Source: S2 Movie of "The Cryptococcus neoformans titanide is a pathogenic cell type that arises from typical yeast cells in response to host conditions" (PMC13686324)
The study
The authors characterise titanides, small oval cells (2–4 µm) of this fungal pathogen that appear in cultures grown under host-like conditions (serum in PBS, 37 °C, 5% CO2). They examine their cell wall, origin, growth, stress responses and role in infection.

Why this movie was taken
To follow individual titanides after a change of medium. Titanides were filtered from induced cultures, washed, stained with calcofluor white (CFW, binds cell-wall chitin; apparently the cyan signal) before loading, and placed in a microfluidic chamber perfused with rich YPD medium at 1 µl/min, 30 °C. The paired pillars are cell traps, with a 1.7 µm gap at the narrow end. Three biological replicates (A–C) are joined one after another, so view, appearance and clock may change at the joins. Images were taken every 20 min; the printed clock is probably hours:minutes. Scale bar 10 µm. The exact strain is not stated for this movie.

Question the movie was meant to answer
What, if anything, happens to the size, shape and division of titanides in fresh rich medium, when, and how similarly do different cells behave?

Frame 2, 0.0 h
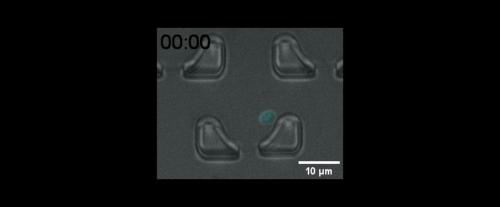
The system is a single titanide, a small oval cell of the yeast *Cryptococcus neoformans*, moved from starvation-like host-mimicking conditions (serum in PBS, 37 °C, 5% CO2) into flowing rich medium at 30 °C. Its shape and size are held by a wall of glucans, chitin and chitosan that resists turgor, so the cell can enlarge only by loosening that wall and inserting new material. In ordinary cryptococcal yeast, nutrients drive growth until the cell commits to division, and a bud then emerges from a polarised site. The experiment asks whether a titanide can re-enter this programme, and whether it must first grow and round up.

Calcofluor white was applied before loading, so it marks chitin already in the wall. Expansion should dilute this label, and a bud built from new wall should be dim, although bleaching could also weaken the signal.

At the start the cell is oval, roughly 4 by 3 µm, within the titanide range, and carries no visible bud. It is stained over its whole outline and rests against the upper flank of a trap pillar, well above the 1.7 µm gap, so the trap does not appear to be squeezing it into shape. One frame cannot tell whether it is dormant, already growing or even alive; budding would settle that.

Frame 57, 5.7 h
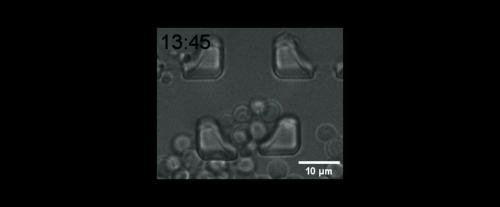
The titanide has re-entered the yeast cycle, growing first and dividing afterwards. Its outline turns from oval to round within about 30 minutes, before it has gained any visible area, so the wall may be relaxing or the cell may simply have turned end-on in the flow. Enlargement follows from a little after 01:00 and reaches about 5.3 µm by 06:15, a three- to fourfold gain in volume that needs wall synthesis and remodelling. Only at 06:30 does a bud appear, probably because the cell must first rebuild biosynthetic capacity and reach a critical size.

After that lag, division is quicker. The first daughter is about 4 µm and detached by 08:15, and has gone from the trap by 08:30, when a second bud has already replaced it on the same flank. That second bud is nearly mother-sized by 09:15, and by 11:15 the mother carries a further one, while the second daughter has small neighbours that are likely its own buds. Calcofluor dims as old chitin spreads over a larger wall, but the label summed over the whole mother also falls to about half by 06:45, so bleaching or dye loss probably contributes. The daughters look unstained, so their walls are new.

By 13:45 the trap holds a cluster. Unstained cells below the trap from 09:15 probably arrived from elsewhere, so not every cell is a proven descendant.

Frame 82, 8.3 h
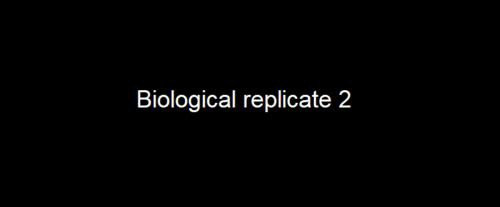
The titanide's surroundings are now a crowded population of ordinary-looking yeast: between 13:45 and about 18:00, round, mostly 4–6 µm cells pack the space around the traps, with none obviously keeping the small oval titanide form. This supports the switch to yeast-type growth being inherited by daughters rather than a brief swelling.

The original cell is still faintly ringed by calcofluor above the trap at 14:45. It is then pushed away from the trap by the expanding cluster toward the next row of pillars, where its label can be followed until about 16:30. It is still only about 5–5.5 µm, so its growth appears to have levelled off at yeast size. A smaller cell touching it at 15:45 may be another bud. After 16:30 it is lost in the crowd.

The field fills fastest between 14:45 and 16:45, as a front advancing from below the trap. That is probably too many cells for one founder, so growth and pushing by neighbouring lineages likely contribute. By 19:00 some cells look angular, consistent with mutual compression, and further division cannot be judged. Replicate 2 will test whether the lag and rounding recur.

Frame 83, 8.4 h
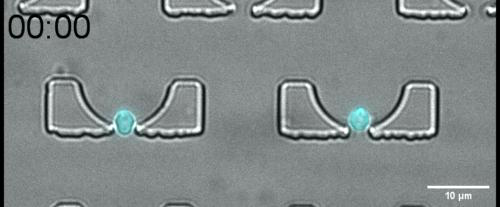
The culture has been reset: this is a new biological replicate at 00:00, with two separate titanides that have only just met rich medium. Both are small, about 3.5 by 4 µm (near the top of the titanide range), and neither carries a clear bud. Calcofluor labels each cell strongly, so their walls were made before loading and carry ample chitin. The first cell is plainly oval, while the second is already closer to round, so titanides probably vary somewhat in shape before growth resumes.

Unlike the first founder, these cells sit in the narrow ends of their traps. The pillar tips touch or nearly touch the flanks of the oval cell, so confinement could contribute to its elongation or later steer its expansion and budding.

No other cells are visible nearby, which should make descendants easier to assign. Sharing one medium and clock, the pair can show whether the growth-before-budding lag is synchronous.

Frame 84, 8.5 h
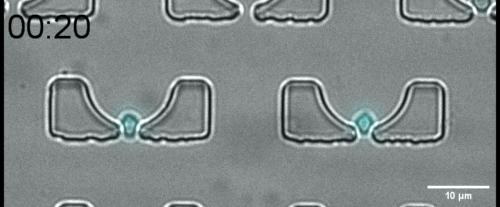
Neither titanide has detectably begun to grow or bud after 20 minutes in rich medium. This fits the first replicate, where enlargement took hours and the bud came later still. The cells are probably sensing nutrients and rebuilding ribosomes and metabolism, none of which would be visible here.

Both cells look narrower and more angular, tapering toward the gap, but the pillar edges have reversed contrast, so a focus shift can account for this, as well as for the dimmer, haloed calcofluor. It should not be read as shrinkage or loss of chitin. Both remain at about the same depth in their traps, so flow has not forced them through. The taper may still partly reflect a deformable wall pressed between the pillar tips.

A third calcofluor-stained cell now shows in the trap at the upper edge, either newly caught or brought into view by the slight field shift. Descendants may therefore be harder to assign than I suggested.

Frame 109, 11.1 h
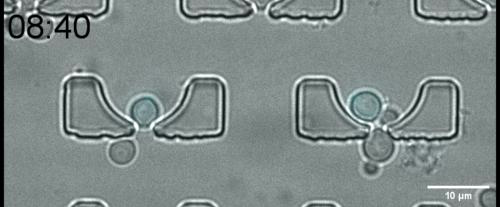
Both titanides repeat the first founder's order: they enlarge and round up before they divide. Growth is slight at 01:40, clear by 03:00, and has brought each cell to about 4.5–5 µm by 04:40. The mothers then change little in size, probably because new membrane and wall are redirected to a bud. The oval cell's first bud just shows beyond the gap at 04:40 and is plain at 05:00. By 05:40 that daughter is about 4 µm and detached, and by 06:00 flow has removed it and a second, unstained bud lies in its place. A third follows by 07:20 and hangs free beside the gap at 08:40.

The rounder cell is almost synchronous. Its first bud pushes through the gap at 05:00, and the unstained cell below it at 06:00 is that daughter, just released. Its second bud replaces the first at once, grows to nearly mother size by 07:20–08:00 and bears its own probable bud at 08:40, under three hours after it emerged. The mother has then shifted out of the gap beside another small cell, probably its next bud.

The tapered end stayed in the gap as the cells grew, so that taper was partly real wedging. Successive buds emerging at the same place could reflect guidance by the gap, but cryptococcal mothers also normally bud repeatedly from one region of the wall (PMC7957021).

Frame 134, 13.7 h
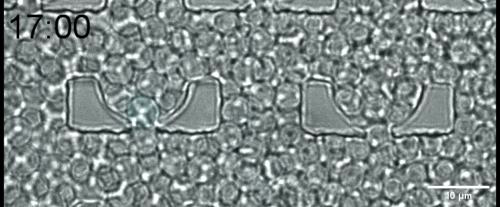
The founders now act as established yeast mothers, holding a stable size while they bud repeatedly. The wedged titanide stays about 5 µm across and keeps replacing its daughters: new unstained buds show beyond the gap at 09:00, 10:00, 11:20, 12:00, 13:00, 14:00 and 15:00, about one an hour, and each earlier daughter detaches and is carried off by flow. This pace is at least as fast as in ordinary *Cryptococcus*, where buds emerge about every 75 minutes in rich medium (PMC5137879), so the former titanide shows no lasting handicap. *Cryptococcus* mothers also bud repeatedly from one region (PMC7957021), which fits the fixed exit here, although the gap itself could impose the direction.

The second founder, out of its gap, still buds on the side facing it at 09:40. It is pushed up its trap by 12:40, is carried to the space between the traps by 14:20, touching an unstained cell, and is then lost.

Ordinary-sized unstained yeast fill the field, but groups enter from outside from 10:00 and some leave by 14:20, so crowding is not a measure of these founders' output. By 15:40–17:00 cells overlap in depth, probably stacked under growth pressure, and further budding cannot be followed.

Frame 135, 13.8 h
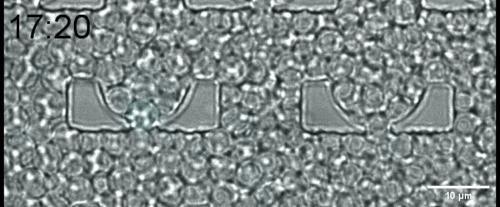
The founder keeps its place and its old wall while the yeast around it continue to turn over. After 17 hours the wedged mother still carries calcofluor at the gap, and no neighbour is clearly stained. Old chitin has therefore stayed largely with the mother while buds are built from new wall.

The pack is crowded but not jammed. Most neighbours cannot be matched across these 20 minutes, and a round, unstained cell of about 4 µm now sits against the pillar beside the founder, where smaller, less distinct outlines lay before. It was probably pushed or carried in, since growing from a small bud to that size in 20 minutes would be unusually fast. Flow and growth pressure could both drive this mixing.

The founder's outline is now blurred and its label more diffuse, probably because of overlapping cells and focus, so neither a size change nor a new bud can be read.

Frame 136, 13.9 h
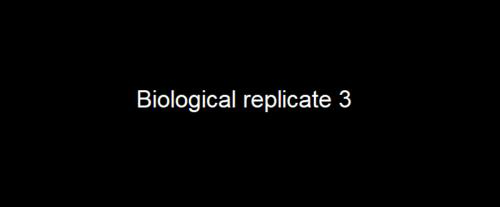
No cells are shown here: a title card ends the second culture and announces the third biological replicate, so the packed yeast did not disappear or die. The second founder culture was last seen at 17:20, with the wedged mother still carrying old calcofluor-stained chitin among unstained yeast.

So far, three titanides from two independent cultures have resumed growth. In all three, enlargement to about 5 µm came before budding, and the first bud appeared at 06:30 in the first culture and at 04:40 and 05:00 in the second. Sister titanides sharing one medium were therefore nearly synchronous, while the two preparations differed by more than an hour. The order suggests that small size delays division until biosynthetic capacity and cell volume recover, though a size threshold has not been tested directly.

The third replicate can show whether that lag recurs in another preparation, and whether any titanide stays dormant or buds while still small.

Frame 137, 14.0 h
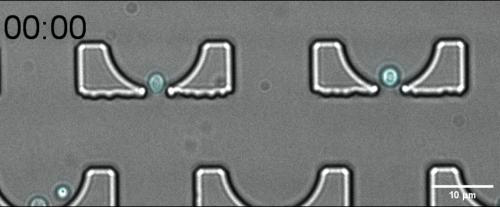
A third, independent preparation of titanides is now at the start of its exposure to rich medium, and these founders are probably still in the non-growing state set by the starvation-like conditions. The cell in each upper trap is about 3 by 3.3 µm by the scale bar and has no visible bud. The first is plainly oval, while the second looks rounder, as an oval cell would if seen nearly end-on. Calcofluor marks both, as expected for chitin-bearing walls made before loading.

These cells look somewhat smaller than replicate 2's founders, roughly two-thirds of their volume, although a different focus and the unknown tilt of each cell make that rough. If division waits for a minimum size, they might need slightly more growth before budding.

Each sits at the mouth of its gap, apparently without being squeezed between the pillar tips, so the oval form is probably their own. Two more stained cells lie in the lower trap, one cut off by the field edge. With no unstained yeast evident yet, early buds should be easier to assign.

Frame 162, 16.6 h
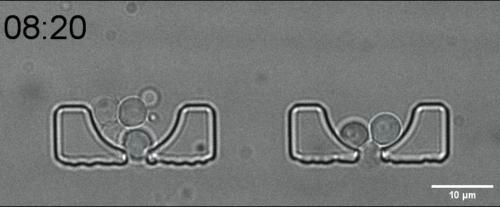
The third preparation repeats the growth-before-budding order, so the lag recurs in all three replicates. Both founders are round and a little over 4 µm across by 02:40, and about 5 µm by 07:00. Calcofluor fades on them, as spreading of old chitin would predict, but both cells lose about half their label together between 01:40 and 02:00, so an imaging change or bleaching accounts for much of it.

The first founder's bud shows at 05:20 and is unmistakable at 05:40, distinct from the particle drifting nearby since 02:00. Further buds follow at 06:40 and 08:00, and the first daughter starts its own bud at 08:00, so the unstained cells around this founder are its descendants. They emerge on the side away from the gap, so the trap does not dictate where a founder divides.

The second founder shows its first bud at 06:20, already about 4 µm by 07:00, and a second at 07:40 toward the gap. Defocus from 05:20 to 06:00 could hide a slightly earlier start. The lags, a little over five and about six hours, overlap those of the earlier cultures, so these cells show no distinct delay tied to their starting size.

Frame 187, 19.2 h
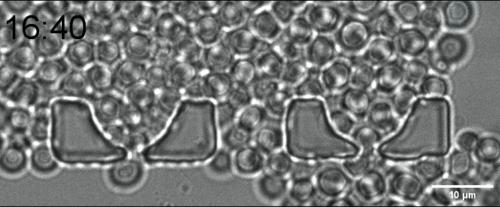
Each founder has now produced a microcolony, and growth is continuous enough in both to support clonal descent. The second founder's group rises from about three cells at 08:20 to six at 09:40, eight at 11:00, sixteen at 12:40 and roughly twenty-five by 14:00, a doubling every 1.5–2 hours. The first founder's group grows at a similar pace, from about five cells at 08:20 to about thirteen by 11:00, with new cells appearing as small buds on cells already present rather than drifting in. Daughters evidently bud within hours, without repeating the founder's long lag.

Only the founders carry clear calcofluor label, so descendants' walls are new. The second founder stays near 5 µm as expanding progeny push it outward, and is the stained cell at the colony's edge at 16:40. The first is displaced from its gap by about 11:00, is pressed into an angular outline by 12:20 and loses its distinguishable label after 16:00.

The colonies touch at about 14:40, have merged by 15:20 and then probably stack. Neighbouring cells flatten against each other, consistent with growth pressure, yet remain mostly 4–5 µm, with no obvious return to titanide form.

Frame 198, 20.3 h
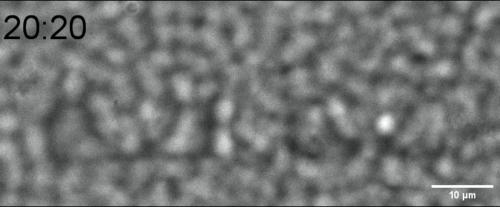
The descendants keep multiplying until they run out of open space, and then probably pile up in depth. At 16:40 and 17:20 the colony still has a free edge beside the second trap; by 18:00 cells occupy that space, and by 18:40 they also fill the strip below the traps. An advance of several micrometres in 40 minutes is too fast for the edge cells' own growth, so expansion throughout the pack probably pushes the front outward, perhaps joined by neighbouring colonies.

From 19:00 the pillars lose their outlines too, so defocus and scattering through stacked cells explain the vanishing cell borders; this is not evidence of lysis. Cell-like texture within a pillar outline at 19:40, and more widely at 20:20, suggests that cells lie above or below the pillars, possibly because growth pressure has lifted the chamber, though blur could mimic this.

The remaining stained founder is at the very edge of view at 17:00 and gone by 17:20, probably pushed out of the field by the advancing colony. Late size, budding or any slowing of growth cannot be judged.

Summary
Titanides are small, walled yeast cells that return to yeast-type growth when rich medium replaces host-like starvation. Growth requires loosening the wall and adding new material, and division requires a polarised bud. In all three replicates, founders began small, oval to nearly round, calcofluor-stained and without a clear bud (00:00). The first founder looked round within 30 minutes, before it grew; all five then enlarged over hours to about 5 µm and became or stayed round. First buds appeared at 06:30 in A, at 04:40 and 05:00 in B's two founders, and at 05:20 and about 06:20 in C's. The founders then stayed near 5 µm, and B's wedged founder put out ten buds between 04:40 and 15:00, about one every 70 minutes. Replicate C's second colony grew from about three cells at 08:20 to about twenty-five by 14:00. Old chitin stayed mainly with founders, while descendants were unstained. Yeast eventually packed the chambers, probably stacking in depth, so late growth could not be judged.

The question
The movie answers this partly, though the main sequence is clear: titanides grow, round up, and then bud as ordinary-sized yeast. The 00:00 frames of each replicate show the starting cells; 01:00–06:30 in A, 01:40–05:00 in B and 00:20–06:20 in C show the transition. All five followed founders enlarged and then budded, after lags of 4.7 to 6.5 hours. B's pair budded within about 20 minutes of each other, C's within about an hour. Only C's second founder was out of focus just before its bud was seen, so it could have started slightly earlier. Five cells cannot establish the whole population's behaviour or exclude dormant ones. Focus shifts, cell tilt and sampling (every 15 minutes on A's clock, 20 in B and C) limit size and timing, and drifters and crowding obscure lineages. Without an unchanged-medium control, the trigger is not isolated.

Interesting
1. The long lag seems to occur once. After it, B's wedged founder budded about every 70 minutes, close to the 75-minute period of ordinary *C. neoformans* in rich medium (PMC5137879), and two daughters began their own buds about 2 h 40 min after emerging. Titanides may need to rebuild ribosomes or reach a critical size before dividing. I am fairly confident of the difference, but not its cause. Track size with ribosomal and cell-cycle reporters, and compare starved ordinary yeast.

2. Founders kept old chitin while buds lacked visible stain. The mother's wall may therefore be a lasting record of its titanide origin. Confidence is high for unequal label inheritance. Fading is not a measure of wall growth here: the label summed over whole founders also fell by half or more, sometimes in both cells within one 20-minute step, so imaging changes, bleaching or dye loss add to dilution. Pulse-chase with two wall dyes, plus unexcited and non-growing controls, would separate these.

3. Titanide-derived mothers seem to reuse one bud region. B's wedged founder budded through its gap every time, but A's unwedged founder also put its first two buds on the same flank, and C's first founder budded away from its gap. Ordinary cryptococcal mothers bud repeatedly from one region (PMC7957021), so the trap is not needed to explain this. Confidence is moderate, because flow and contact can turn cells. Compare wedged and free cells, vary flow direction, and image polarity markers and bud scars.

